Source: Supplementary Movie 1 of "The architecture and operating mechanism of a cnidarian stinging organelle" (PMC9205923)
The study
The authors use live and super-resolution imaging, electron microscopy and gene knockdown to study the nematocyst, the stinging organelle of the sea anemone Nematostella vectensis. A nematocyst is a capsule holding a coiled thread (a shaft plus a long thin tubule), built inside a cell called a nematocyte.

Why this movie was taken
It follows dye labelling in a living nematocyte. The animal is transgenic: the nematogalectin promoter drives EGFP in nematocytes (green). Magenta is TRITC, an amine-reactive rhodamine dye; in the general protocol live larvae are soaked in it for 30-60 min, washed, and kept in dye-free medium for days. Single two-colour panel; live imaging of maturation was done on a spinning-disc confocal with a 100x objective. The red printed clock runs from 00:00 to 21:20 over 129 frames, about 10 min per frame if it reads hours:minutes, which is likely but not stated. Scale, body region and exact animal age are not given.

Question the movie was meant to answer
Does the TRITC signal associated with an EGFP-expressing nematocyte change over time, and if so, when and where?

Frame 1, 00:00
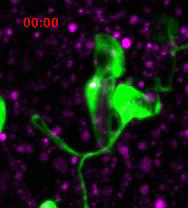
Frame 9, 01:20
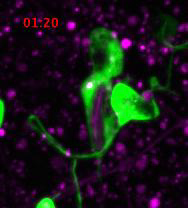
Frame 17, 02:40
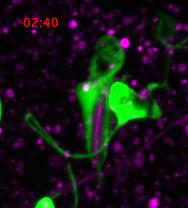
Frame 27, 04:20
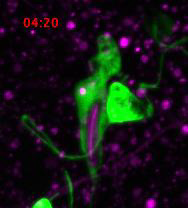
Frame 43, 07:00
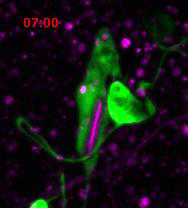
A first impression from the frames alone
A capsule gains TRITC over hours, mostly along one axial line. The frames show faint diffuse label becoming one strong axial line by about 08:00-09:10, while puncta outside the cell fade. If the animal was washed into dye-free medium as in the general protocol, the cell must capture retained dye or secrete already labelled protein into the capsule. A closing capsule would be expected to exclude dye, so a slow, saturating gain points to a window when shaft proteins are reactive, accessible or being delivered. Focus explains part of the first step (00:00-00:30), but not the later smooth rise through several tilts.

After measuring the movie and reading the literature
A stinging capsule slowly brightens with dye
In the one developing sea-anemone stinging capsule that could be followed, dye signal on the coiled harpoon about doubled between hours 1-2 and 8-9 and then stayed level, which is what the authors made the movie to show.

A nematocyst is made by secretion; its thread grows outside the capsule and is then drawn inside, after which the capsule matures (Hydra). This movie offers one capsule at that late stage, so every claim here is 1 of 1, and no other opened movie can repeat it. The decisive tests, 3D stacks and a second dye or blocked secretion, cannot be run.

What is seen is clear. The capsule's TRITC signal climbs steadily to about 8 h and then stays level; background-subtracted axis signal goes from 57 at 1-2 h to 139 at 7.5-9.2 h. The gain is 1.7-fold without background subtraction and 2.2-2.3-fold with it, and persists when frames of similar tilt are compared. All three thirds of the shaft brighten. Outside puncta meanwhile fade.

Several results limit this. Part of the first hour is refocusing. Later tilts lower the axis signal by roughly 10-15%. Of 195 displaced regions, five rose as much as the capsule, so size alone is not proof; the smooth, localised rise is stronger evidence. Of two other shafts glimpsed in the field, one is unchanged from 09:20 to 18:30 and one dims, so the plateau cannot be cleanly separated from bleaching.

The first reader's wording needs one correction. Diffuse label does not turn into a line: the axis holds 41-46% of capsule signal throughout, and the surround slightly leads. Optical blur prevents assigning this to the tubule.

The interpretation is partly supported. Net accumulation on an already invaginated thread is likely, about 75%, and matches the mix of unlabelled, faint and bright threads in Supplementary Fig. 1a. Dye would have to come from stores in the animal if the published soak, wash and dye-free days apply, but this movie's schedule is not given. Free dye, labelled protein and brightening of bound dye are indistinguishable here, and a closing window is untested.

The paper reports the phenomenon: the caption names dye incorporation in the capsule, the text places it in maturation after invagination, and the authors' review reply says late wall maturation. Supplementary Figs 3 and 4 show the same split between TRITC-positive mature and Ncol4-positive maturing capsules, and Supplementary Fig. 6 measures endpoint shaft TRITC. I found no single-capsule time course in what I opened. That curve, from one cell, is all that is added. The finding is real, ordinary and already in the source.

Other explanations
1. Focus or depth change. For: early blur, 10-15% later dips. Against: trend at matched tilt, width nearly constant, 4.5% plateau CV. About 10% as main cause; slow depth drift is untested without z.
2. Brightening of dye already bound (dequenching, capsule chemistry). Nothing here tests it. About 12%.
3. Rising display gain. Against in 0-9 h: puncta, median and EGFP fall. The unchanged second shaft (n=1) covers 09:20-18:30 only; the top-right shaft dims. About 2%.
4. Redistribution of existing capsule label into the axis. Against: core share nearly constant and total rises. About 1%.
5. EGFP bleed-through: EGFP falls as the line rises, and the line lies in an EGFP-poor region. <1%.
Within accumulation, free dye versus delivered labelled protein cannot be ranked. Knockdown of v1g243188 lowers shaft TRITC (Supplementary Fig. 6d), so shaft composition matters, but that does not separate the two.

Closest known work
PMC9205923 (opened): nearest; same movie and same claim of late incorporation after invagination. Left as new: only the measured time course of one capsule. PMC10014300 (opened, passages): Hydra tube invagination followed by wall hardening, live NOWA-GFP imaging; no reactive-dye uptake in passages read. PMC3145756 (opened, passages): Nematostella minicollagen antibodies stain developing but not mature capsules, except spirocysts; fixed tissue, antibodies rather than dye. PMC10548089 (opened, passages): capsule biogenesis and miR-2022; no TRITC time course in passages returned.

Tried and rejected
Tilt as sole cause, diffuse-to-line redistribution, bleed-through, shaft saturation, rising gain. Not used as proof: the neighbour (unknown stage, green nearly saturated), the clipped bright spot, and the two partial shafts, which disagree (one stable, one dimming). Dropped from the first draft: fitted time constants, and the null expectation that no moved ROI would match (5 of 195 did). Six searches: no other time course of amine-dye uptake in a maturing nematocyst in titles and openings returned.

